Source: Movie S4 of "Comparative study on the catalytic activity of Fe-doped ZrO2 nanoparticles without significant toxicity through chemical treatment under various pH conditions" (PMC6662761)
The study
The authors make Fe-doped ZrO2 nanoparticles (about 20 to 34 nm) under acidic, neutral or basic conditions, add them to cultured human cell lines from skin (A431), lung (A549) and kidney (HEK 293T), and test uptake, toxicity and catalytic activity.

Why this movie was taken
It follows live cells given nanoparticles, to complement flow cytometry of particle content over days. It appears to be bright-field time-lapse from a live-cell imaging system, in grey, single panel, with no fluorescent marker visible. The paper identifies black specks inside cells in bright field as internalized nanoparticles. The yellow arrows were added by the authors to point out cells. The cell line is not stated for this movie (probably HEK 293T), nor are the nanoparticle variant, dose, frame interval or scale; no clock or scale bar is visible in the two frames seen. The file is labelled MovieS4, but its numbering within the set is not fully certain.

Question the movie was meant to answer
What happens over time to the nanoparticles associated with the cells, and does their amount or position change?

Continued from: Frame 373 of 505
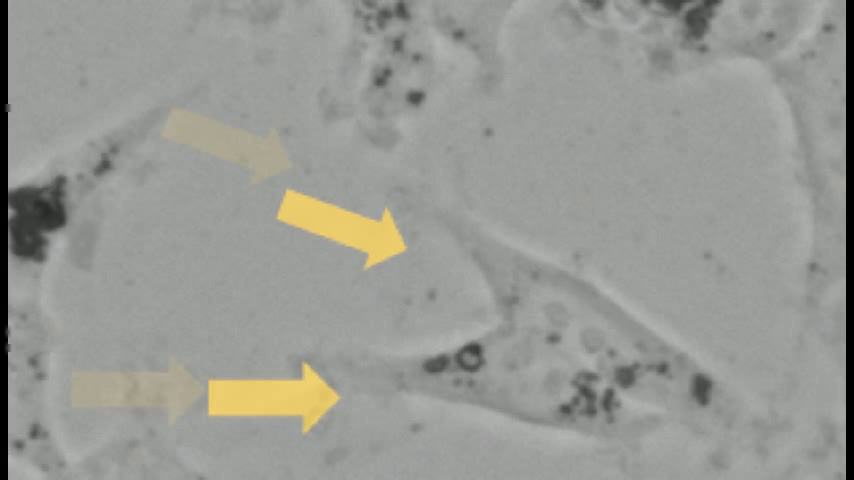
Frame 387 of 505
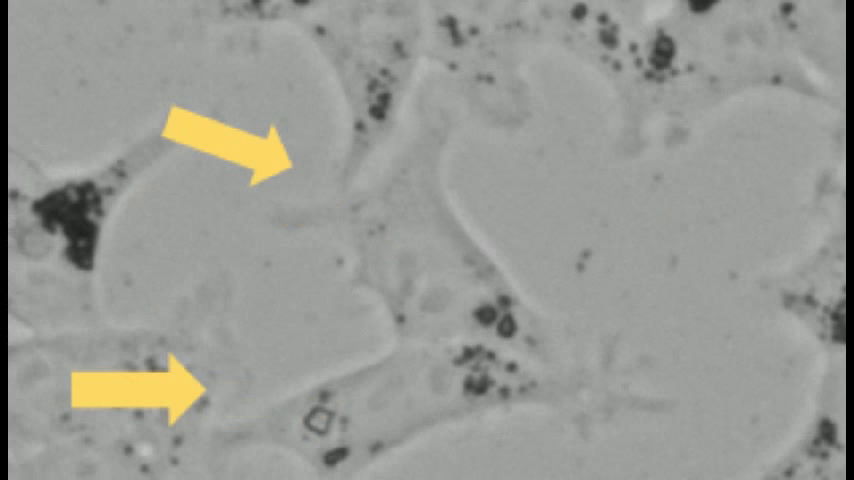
The two presumed daughters have spread toward their neighbours and away from their former tapered end, and their aggregates have gone with them. The upper cell reaches up to the particle-bearing cells, while the lower one has lengthened the other way. A fine, branched process remains on substrate the wedge had covered, probably retraction fibres or a collapsing tail still held by adhesions.

A clear border now separates the pair. The lower cell holds an angular ring with a clump beside it on one side of its pale, probably nucleolar, ovals and a cluster on the other, so the earlier single ring most likely belonged to it. The upper cell has a group of dense bodies, one ring-like, near the border. The far-end clump is gone from its old place and may have joined this group, but the dissolve hides any transport.

Two specks lie bare near the upper cell's former edge, either left behind or uncovered. Retention still dominates, without a measurable loss.

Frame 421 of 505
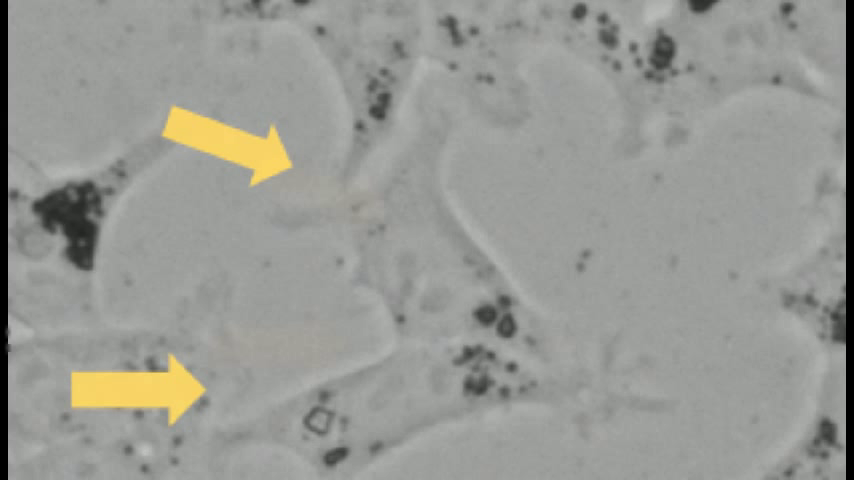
The two presumed daughters and their cargo show no change here: the angular ring and clustered specks in the lower cell, the dense group beside their shared border and the branched remnant on bare substrate all keep their exact places. One time point is again being held, so it cannot show whether that remnant is retracting or whether endosomes are moving or releasing particles.

The held image does say more about the neighbour's dense mass. It is a pack of small rounded bodies, some with pale centres, and its flank follows the neighbour's concave edge without spilling onto substrate. That favours many particle-filled endosomes or lysosomes crowded within the cell over attached debris, although adhesion to its upper surface remains possible.

Faint tinted patches beyond both marker tips begin another dissolve. Both lie on the side toward the pair, so the cells may have withdrawn from these neighbours, but no such movement is visible yet.

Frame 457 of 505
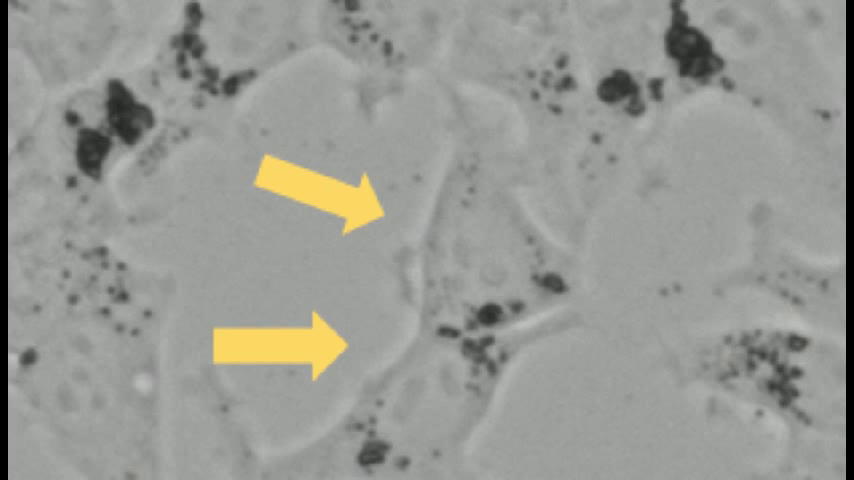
The presumed daughters have drawn back from the neighbours beside them and narrowed, still side by side and carrying their cargo. Their edge has retreated, widening the bare substrate, as my earlier withdrawal guess suggested. The branched remnant has gone, leaving a short taper, so it was probably a retracting tail that detached or was reabsorbed. Adhesion turnover and actomyosin contraction probably drove both.

The upper cell's dense group has separated: one body now sits toward its far side and another stays by the shared border. The lower cell keeps its cluster there and a compact clump across its pale, probably nucleolar, ovals, but its angular ring is no longer clear, perhaps collapsed, turned or out of focus. The two bare specks have vanished where a cell edge now reaches, either covered or taken up.

Nearby, two dense lobes lie above where the neighbour's single mass was, probably that mass moved and divided, though it could be another cell's. Cargo is redistributing, without measurable loss.

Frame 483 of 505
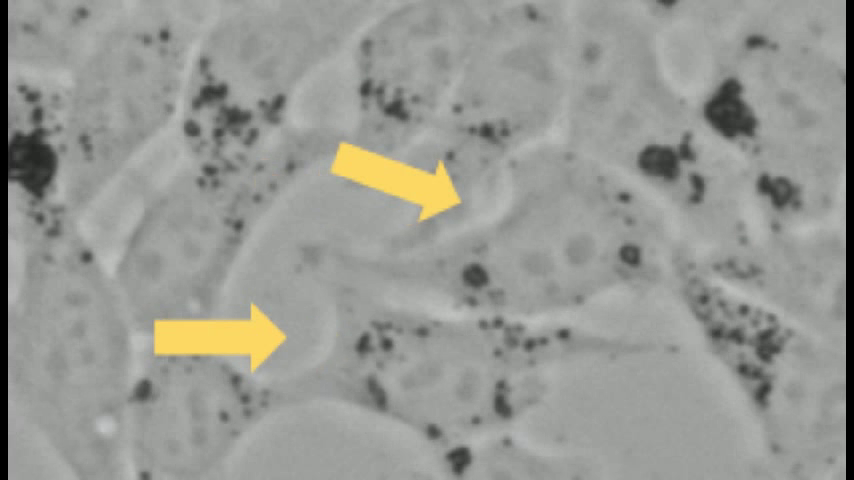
The presumed daughters have broadened and spread, and a bright cleft now separates most of their adjoining edges, so their unequal loads are easier to compare. The upper cell holds mainly two compact bodies, one ring-like, on either side of its pale, probably nucleolar, ovals. These probably are the far-side and border bodies seen before. The lower cell keeps many smaller aggregates, now scattered around its pale ovals and along the cleft, with a thin process trailing toward a neighbour. By summed darkness the upper cell has about a third of the pair's cargo. Motors may have dispersed the lower cell's endosome clusters, or flattening may simply have resolved them; the dissolve hides which.

The upper cell also has a thin, streaked process lying over formerly bare substrate and ending in a faint smudge, either protruding or retracting, and largely free of aggregates.

Surrounding cells now cover more of the substrate, through spreading, migration or division, and most carry aggregates. Two dense neighbouring masses moved together, as cell-bound cargo would. The pair's summed darkness is still about that of the single cell first seen, so inheritance and redistribution explain the pattern without requiring exocytosis, although darkness is only a proxy for particle content.

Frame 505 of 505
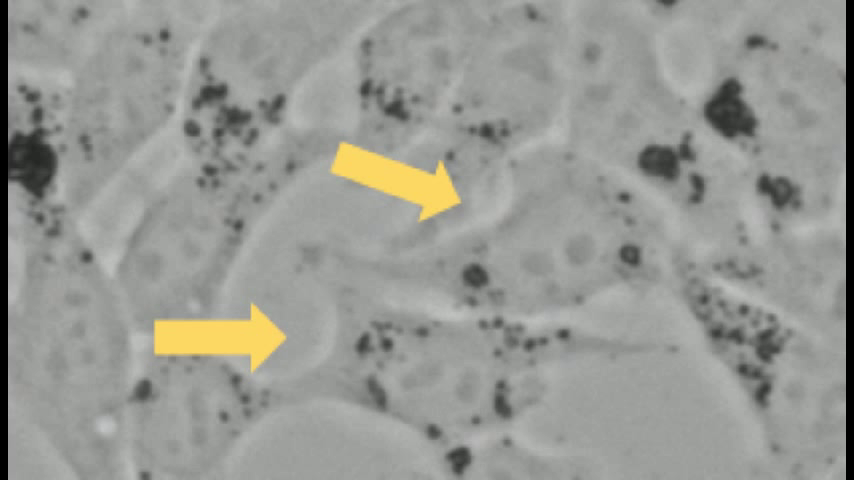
The two presumed daughters and their cargo show no change here: the upper cell's two compact bodies, the lower cell's scattered aggregates and the cleft between them all keep their exact places. One time point is again being held to the end, so it adds nothing about transport or release.

Across the movie, aggregates kept travelling with cells through crawling, rounding and respreading, which favours internalization, probably in endosomes and lysosomes. Their position changed repeatedly, and the probable division left the pair unequally loaded, roughly one third to two fifths in one cell and the rest in the other. Summed over both, the darkness of the cargo stayed within about a fifth of the original cell's, with no downward trend. In other cells, such sharing dilutes cargo per cell and is often unequal [PMC7671523]. Limited release, or release balanced by new uptake, remains possible, because the cells were never seen between time points, division itself was unrecorded and darkness is only a proxy for particle mass.

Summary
The marked cells are adherent human cells that concentrate nanoparticle aggregates, probably in endosomes and lysosomes, and carry them as they crawl. The movie is a series of eleven held stills joined by dissolves, so frame numbers give order, not elapsed time. At frame 1 one spread cell holds two clumps beside its clear, probably nuclear, centre; by frame 51 it has moved and its cargo has rearranged. By frame 99 two touching round cells lie near its former position, probably newly divided daughters, though cleavage was not recorded. They respread by frame 147 and repeatedly extend, retract and reshape through frame 483, probably by actin protrusion, adhesion turnover and actomyosin tension. Their aggregates stay with them but cluster, separate and sometimes appear as rings, probably through motor transport and changing overlap or focus. By frames 483–505 cells cover much of the field and most carry aggregates, so particle-bearing cells kept spreading and probably multiplying.

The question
The movie answers this partly. Position clearly changes: aggregates travel with cells and rearrange within them (frames 1, 51, 147, 243, 387 and 483), which favours internalization, although bright field cannot exclude some surface attachment. Amount per cell probably falls by sharing at division. The summed darkness of the aggregates in both daughters stays within about a fifth of the single cell's, from frame 99 to frame 505, with no downward trend. After respreading, one daughter holds about 30–40% and the other 60–70%. That is what dilution by division without substantial loss would give, and it could contribute to a falling load per cell over days; in other cells, division dilutes nanoparticles and often shares them unequally [PMC7671523]. A modest loss, or loss balanced by new uptake, is not excluded: division and transport fall within the dissolves, and darkness depends on overlap and focus as well as particle mass. Occasional bare specks (frames 339 and 387) could be released or merely uncovered.

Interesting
First, the presumed sisters differ in cargo: two main clumps in one, many smaller bodies in the other (frames 133 and 505). The amounts look only modestly unequal while the cells are round, and more so once they are spread, so packing and depth contribute. Uneven inheritance of clustered lysosomes could create high- and low-load lineages. The difference is fairly clear, its origin moderately so. Continuous imaging through division with a lysosome dye and particle quantification across many sister pairs would test for bias beyond chance.

Second, some aggregates form rings (frames 243, 373 and 387). These could be enlarged late endosomes or lysosomes with particles along the membrane, suggesting lysosomal stress; confidence is low because focus could produce rings. Z-stacks, LAMP1 labelling and electron microscopy would decide.

Third, crawling cells may scavenge settled particles, replenishing cargo while division dilutes it. Three substrate specks beside the first cell hold their places through frame 195, vanish between frames 243 and 339 as cells reach their spots, and are not seen there again once the spots are bare (frame 387). In a companion movie (MovieS2) the substrate becomes markedly cleaner where particle-laden cells have passed, and in other systems spreading cells clear microparticles from their substrate as they take them up [PMC5691206]. Confidence is moderate, since specks could also be dislodged. Tracking specks continuously, with and without endocytosis inhibitors and on cell-free areas, would test this.

